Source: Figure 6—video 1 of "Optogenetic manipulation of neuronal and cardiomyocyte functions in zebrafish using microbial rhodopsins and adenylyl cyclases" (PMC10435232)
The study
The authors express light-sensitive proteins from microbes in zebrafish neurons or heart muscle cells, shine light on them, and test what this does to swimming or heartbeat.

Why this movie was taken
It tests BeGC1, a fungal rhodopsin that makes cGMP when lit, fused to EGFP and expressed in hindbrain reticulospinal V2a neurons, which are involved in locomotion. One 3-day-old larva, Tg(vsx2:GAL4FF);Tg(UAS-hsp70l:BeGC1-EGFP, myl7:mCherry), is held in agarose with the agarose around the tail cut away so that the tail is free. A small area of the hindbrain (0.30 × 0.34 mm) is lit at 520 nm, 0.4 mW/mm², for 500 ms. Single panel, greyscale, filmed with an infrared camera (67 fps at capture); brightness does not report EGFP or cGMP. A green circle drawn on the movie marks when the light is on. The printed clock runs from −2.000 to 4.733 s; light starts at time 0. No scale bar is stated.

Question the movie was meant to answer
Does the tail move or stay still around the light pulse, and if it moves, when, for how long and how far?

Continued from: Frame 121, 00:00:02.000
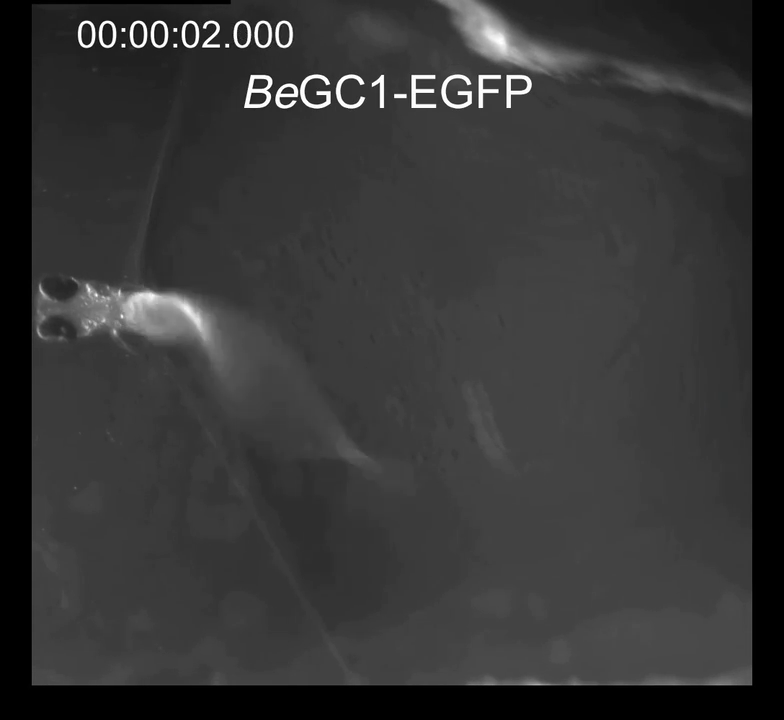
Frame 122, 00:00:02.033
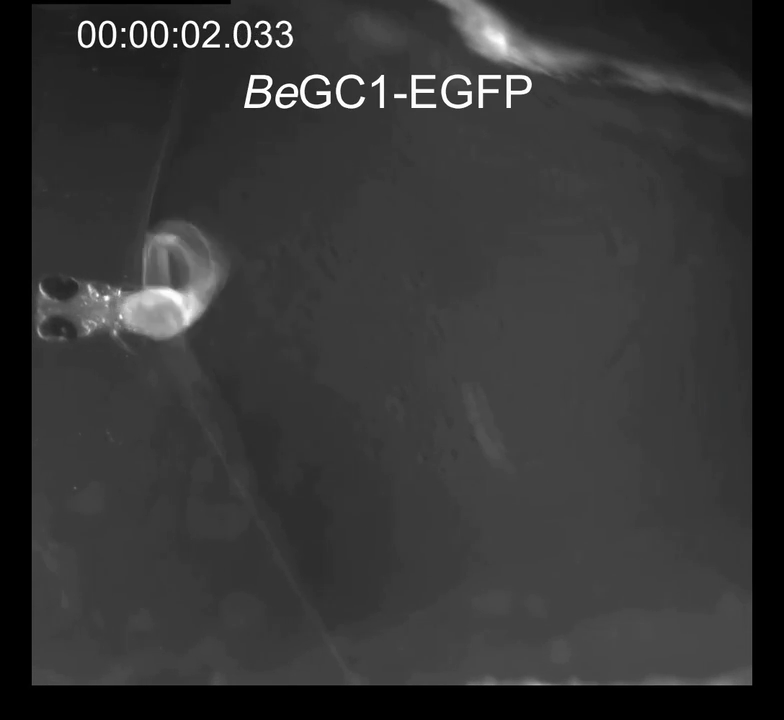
The larva's trunk muscles now produce the deepest bend of the bout, the sixth half-cycle. Within 33 ms the body swings from its shallow fin-side curve to the opposite side and coils into a loop, with the tail folded forward and its end back against the yolk. A faint band along the fin-side gel edge may be a trace of that stroke being completed first.

So much curvature in one direction suggests that many segments on one side are contracting together, whereas the earlier S-shapes suggested out-of-phase segments. In larvae of about this age, such C-shaped bends occur both in escapes, which drive the fish forward, and in struggles (PMC6449084). The coil therefore shows strong recruitment along the body but does not decide between the two, and the cut agarose may have helped fold the tail's end.

Motor drive is clearly not fading at least 200 ms into the bout. Such strong recruitment probably reflects intense descending or spinal excitation, but restraint in agarose could provoke it as readily as cGMP-driven V2a firing.

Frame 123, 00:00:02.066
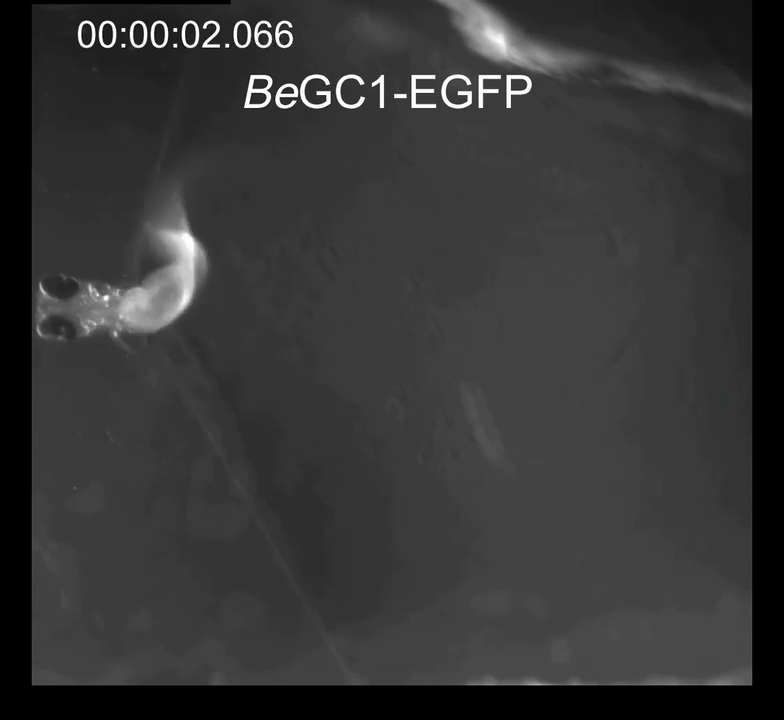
The larva's trunk remains bent away from the fin side, so two successive frames again show the tail on that side, as at 1.866 and 1.900 s, but this time the front trunk has bent further instead of starting back. The loop has opened: the tail's end has come off the yolk and sweeps in a broad, blurred fan beyond a sharp kink, while the yolk and the trunk beside it, nearly in line before, now tilt strongly into the bend.

Curvature has therefore moved headward as the tail unfolds. If this is one continuing contraction, more anterior segments have joined after posterior ones, as in struggling, whose waves are known to run tail to head. Alternatively, a fast fin-side stroke went unseen and this is a new bend starting at the front with the tail lagging, as in swimming. The frame spacing cannot separate these.

Motor drive is still strong at least 233 ms into the bout. The circuit is probably varying the length or spread of its contractions, which neither proves nor excludes lingering cGMP in the V2a neurons.

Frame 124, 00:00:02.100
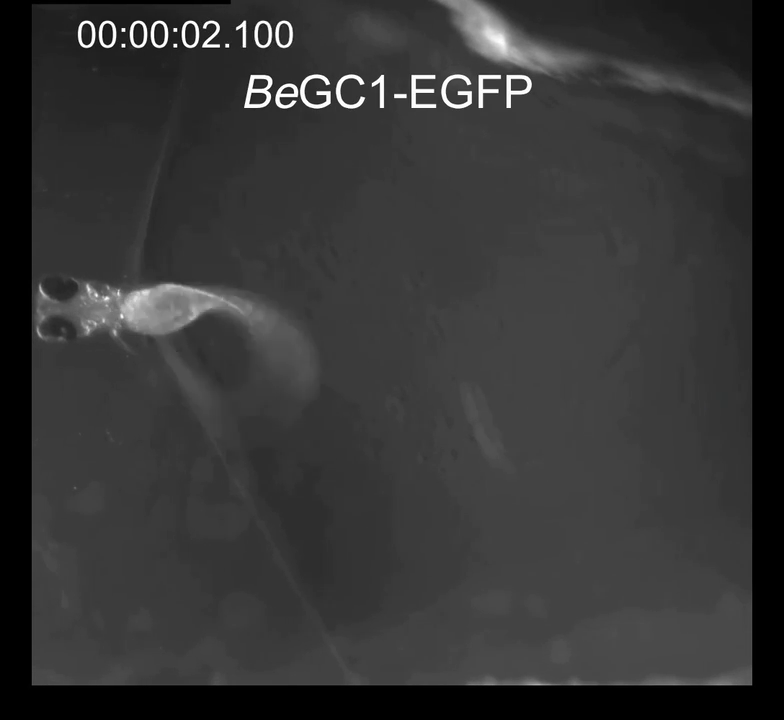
The larva's spinal circuit has switched sides again: within 33 ms the front trunk returns from its steep tilt almost into line with the head, and the tail swings to the fin side in a deep hook. Muscles on that side have almost certainly contracted, since recoil alone would not carry the tail past the midline.

The yolk and the trunk just behind it are sharp, so they are nearly still, while the middle of the tail is smeared over a wide arc. A band along the fin-side gel edge reaches forward to the yolk's flank without joining the trunk there. It is probably the tail's end folded forward, closing a hairpin that roughly mirrors the coil of 2.033 s, although two moments overlaid in one frame could look similar. The curvature lies mainly in the middle and rear of the tail while the front has settled, which fits a bend that has passed tailward, helped by water drag.

The mild curve of the front trunk therefore does not mean fading drive. Alternation has lasted at least 267 ms, still an ordinary bout length, so it does not require continued cGMP-driven V2a firing.

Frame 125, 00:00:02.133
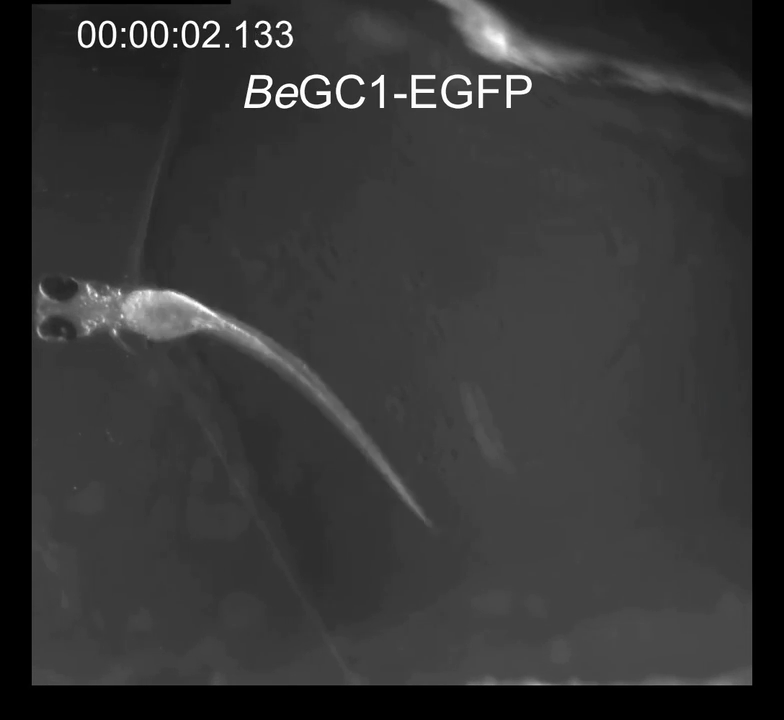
The larva's spinal circuit has probably begun to wind down the bout. For the first time since movement began the whole tail is sharp to its tip, so it is moving more slowly. The deep fin-side hook has opened into one smooth curve, with the end of the tail still pointing about 50° away from the body axis. All segments slowing together, with no S-shape or trailing end, suggests that no strong contraction wave is running along the trunk. The tip lies clear of the cut agarose, so the gel is not stopping it.

Two successive frames now show the body toward the fin side, where muscles probably keep some tension while the vigorous alternation lapses. A brief pause at a stroke's turning point remains possible, so the next bend matters.

At about 0.3 s so far, the bout is of ordinary length. If it ends here, prolonged cGMP-driven V2a firing is not needed to explain its duration, although cGMP could still have triggered it.

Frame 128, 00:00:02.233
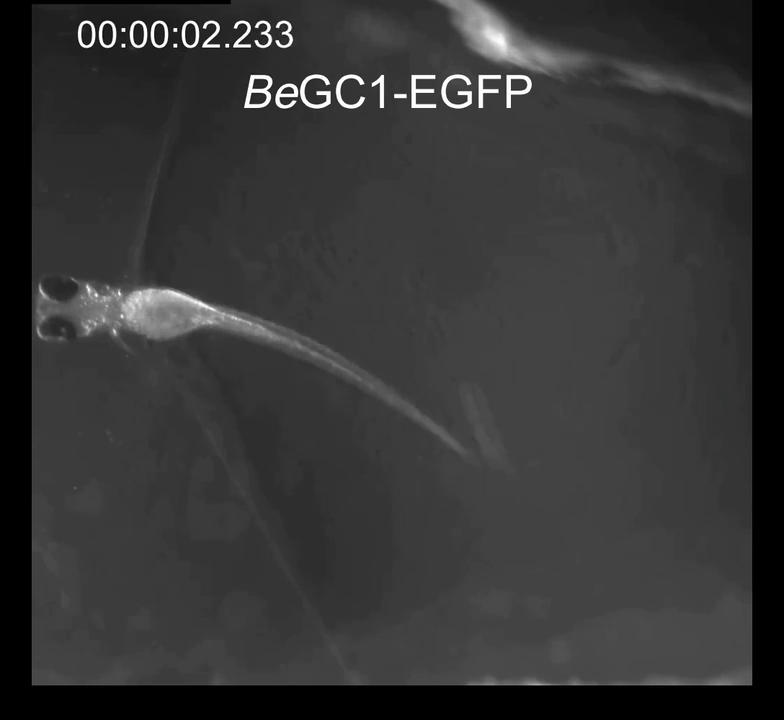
The larva's spinal circuit has stopped its vigorous alternation: over 100 ms the body moves only one way, unbending from its fin-side curve toward the midline, with no stroke to the other side. Earlier strokes switched sides within 33 ms, so this rules out the brief turning-point pause I left open.

The front and middle trunk straighten first, while the tail's end keeps its angle of about 50° for the first 33 ms and then follows. That fits declining tension in the fin-side muscles, with the elastic notochord and skin drawing the body straight against water drag, though weak contraction on the opposite side could help.

Strong alternation therefore lasted about 0.3 s, ending within 1.7 s of light-off. V2a drive has probably fallen below what sustains the rhythm, whether because cGMP is declining or because the circuit ended the bout itself.

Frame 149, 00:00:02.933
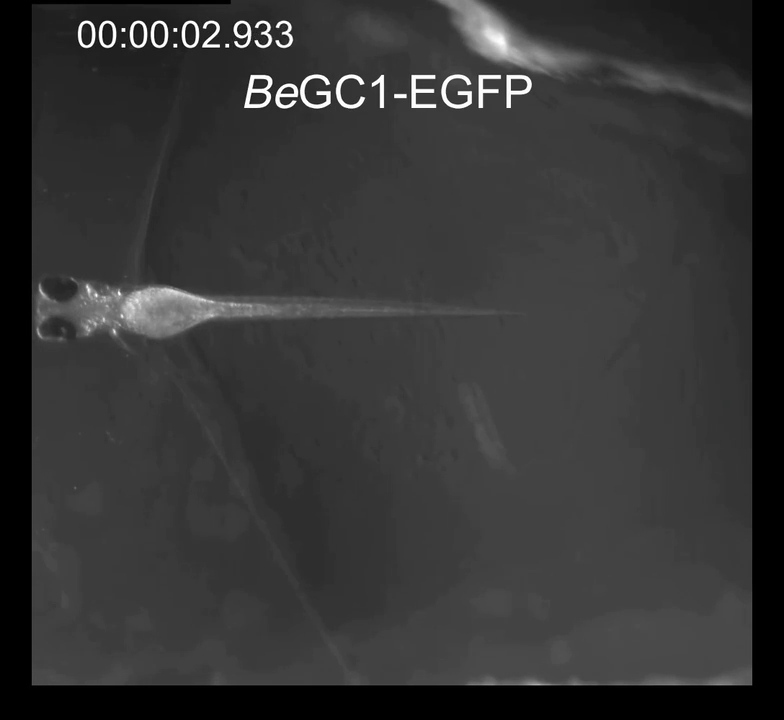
The larva's trunk muscles have let go, and the body settles back toward its resting line. The fin-side bend shrinks quickly at first, roughly halving every 0.1 s for about 0.3 s, then ever more slowly. By 2.933 s the tail is nearly straight but its end still lies slightly to the fin side of where it rested before the bout, by roughly 2% of body length, and there has been no overshoot or stroke to the other side.

That smooth slowing supports my reading of elastic recoil by notochord and skin, damped by water and soft tissue, and makes an active opposing stroke unlikely. Larval fast muscle is known to relax within tens of milliseconds, so the slow final part of this return may also reflect weak, fading motor drive on the fin side.

The response is thus about 0.3 s of strong alternation, then at least 0.8 s of settling. No second bout appears, so V2a drive has probably fallen below threshold. Any cGMP effect that helped start the bout has not visibly kept re-triggering it, but one bout cannot show whether cGMP was its cause.

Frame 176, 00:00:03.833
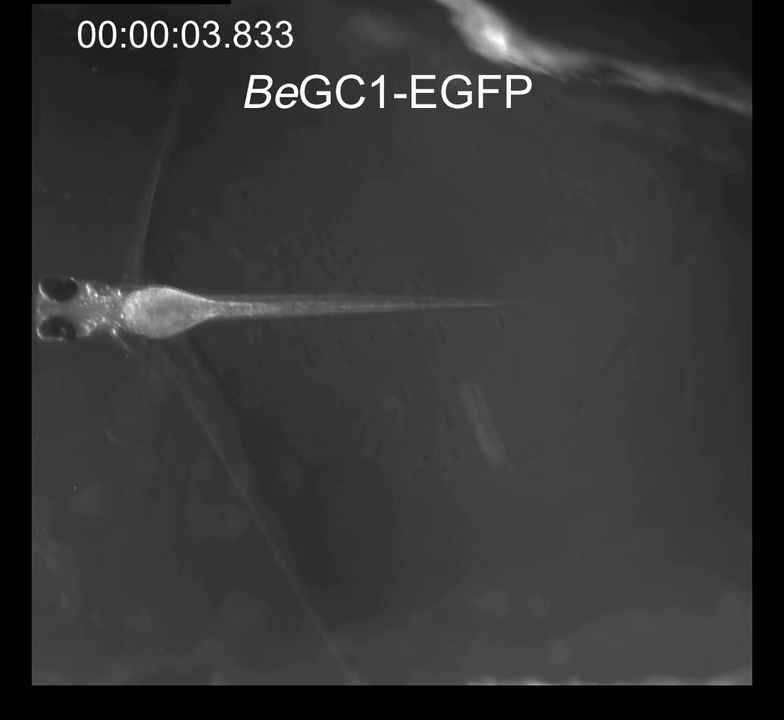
The larva's swimming circuit stays silent, while the tail finishes settling from the bout. Its end creeps a little farther away from the fin side, always in the same direction and by less than the tail's own width near the yolk, while the yolk and front trunk hold still. This removes the slight fin-side curve left at 2.933 s and brings the tail back to its resting line, so settling has lasted at least 1.7 s since the strong alternation ended.

Such slow creep is far longer than a muscle twitch. It probably reflects viscoelastic recovery of the notochord, skin and muscle, though fading slow-muscle tone or residual water flow could contribute.

No second bout appears in any frame up to 3.833 s, 3.3 s after light-off. Any cGMP remaining in the V2a neurons is not visibly driving repeated swimming. That fits cGMP breakdown or circuit fatigue, but equally a single spontaneous bout.

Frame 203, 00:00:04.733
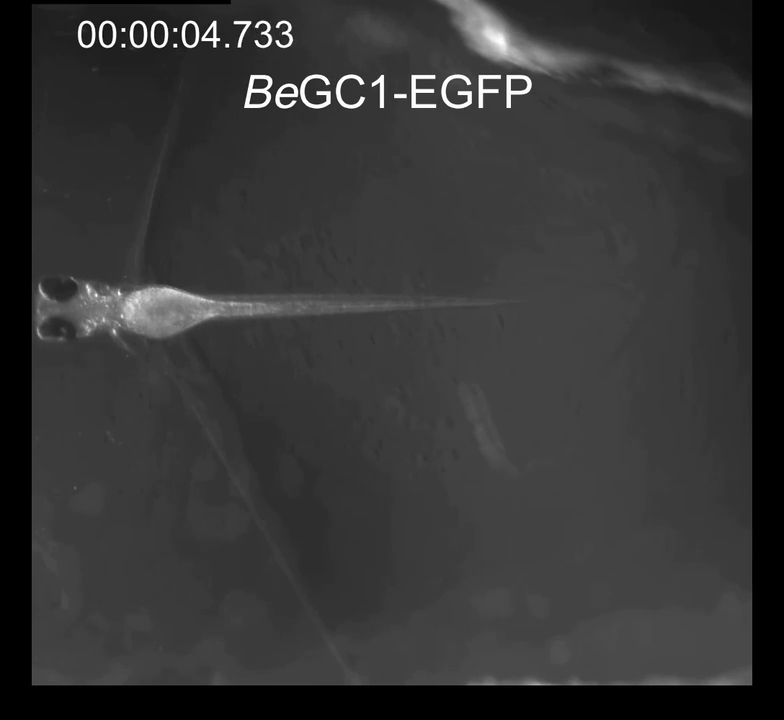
The larva's swimming circuit stays at rest through 4.733 s. The tail lies straight and its slow settling has essentially stopped, with any remaining creep too small to tell from frame-to-frame flicker. No second bout appears in any frame, so the quiet since the strong alternation has lasted about 2.6 s.

The tail's answer to the pulse is therefore one bout, starting about 1.8 s after light onset and lasting about 0.3 s, with left-right bends reaching about 90°, a full coil away from the fin side and, probably, a hairpin toward it. The long delay fits cGMP acting through a slow downstream step in the V2a neurons, with the spinal circuit shaping the bout itself. The later silence suggests that any such drive soon fell below threshold, probably as phosphodiesterases cleared cGMP. A spontaneous or light-evoked sensory bout could look the same: in a similar assay, siblings without a rhodopsin moved in about 15% of trials with 1 s of 520 nm light (PMC10435233). Only repeated trials and siblings lacking BeGC1 could assign the cause.

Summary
Reticulospinal V2a neurons in the hindbrain are known to excite spinal circuits, whose crossed inhibition makes left and right trunk muscles alternate. BeGC1 should convert GTP to cGMP in these cells when lit, but it carries no depolarizing current, so any effect on firing needs a downstream step. Its cyclase activity fades over about 0.3 s after light-off in oocyte membranes (PMC4569695).

The larva's tail lay straight from −2.0 s to light onset, through the 500 ms pulse, and until 1.800 s. By 1.833 s the trunk had bent strongly toward the visible pectoral fin. The sides then alternated, often within 33 ms, with bends near 90°, a full coil away from the fin side at 2.033 s and probably a hairpin toward it at 2.100 s. Vigorous alternation ended near 2.133 s, after about 0.3 s. The body then unbent, mostly by 2.9 s and with slight creep until about 4 s, and stayed still to the last frame at 5.000 s.

Slow cGMP signalling that outlasts the light could explain the delay. The spinal circuit probably shaped the bout, and V2a drive then probably fell below threshold.

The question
The tail moves, but not during the light. It is straight at 0.533 s, just after the pulse, and movement starts between 1.800 and 1.833 s, about 1.3 s after light-off. Strong left-right beating lasts about 0.3 s (for example 1.933 and 2.100 s), followed by a passive-looking return; the tail is straight again by the end. Bends reach about 90° behind the yolk, with a full coil at 2.033 s. The tail's end swings about 0.5 to 0.6 of the visible body length from the midline (1.933 s); without a scale bar, I cannot give millimetres.

The movie answers when, how long and how far clearly for this trial, except beat frequency, which the frame spacing leaves uncertain. It only partly addresses cause: one bout could be cGMP-driven, spontaneous or sensory. In the study's other movies, a larva with the channelrhodopsin CrChR2 moves within about 0.07 s of light onset, whereas larvae with the cAMP-making enzymes bPAC and OaPAC first move after about 2.5 and 3.9 s. A delay of seconds is thus shared by the cyclase tools. However, a larva with the channel GtCCR4 also first moved about 2.3 s after a 100 ms green pulse, so a late bout is not by itself a mark of cyclic nucleotides.

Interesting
1. The bout begins long after light-off, and at full strength. cGMP, or a channel or kinase it acts on, might bring V2a neurons slowly to a threshold. I have low confidence from one trial, since in a similar assay siblings without a rhodopsin moved in about 15% of trials with green light (PMC10435233). Test: vary pulse length and intensity in repeated trials, compare siblings lacking BeGC1, image cGMP and calcium in V2a neurons, and block cyclic-nucleotide-gated channels, cGMP-dependent kinase or phosphodiesterases.

2. The bout mixes S-shaped, swim-like bends with a one-sided coil (2.033 s) and probably a hairpin to the other side (2.100 s). Powerful whole-body bends are normal in escapes and struggles at about this age (PMC6449084), so the circuit may have run an escape-like swim, a struggle, or both, perhaps because of restraint. The coil is certain, but the type of movement is a guess. Test: film at several hundred frames per second, track wave direction, and record motor nerves along the trunk.

3. The tail needs more than a second to recentre fully, always from the fin side. Viscoelastic notochord and skin, or lingering slow-muscle tone, could explain this. The slow return is clear, but its cause is uncertain. Test: bend the tails of paralysed larvae, release them and compare recoil; record muscle activity in unparalysed larvae.

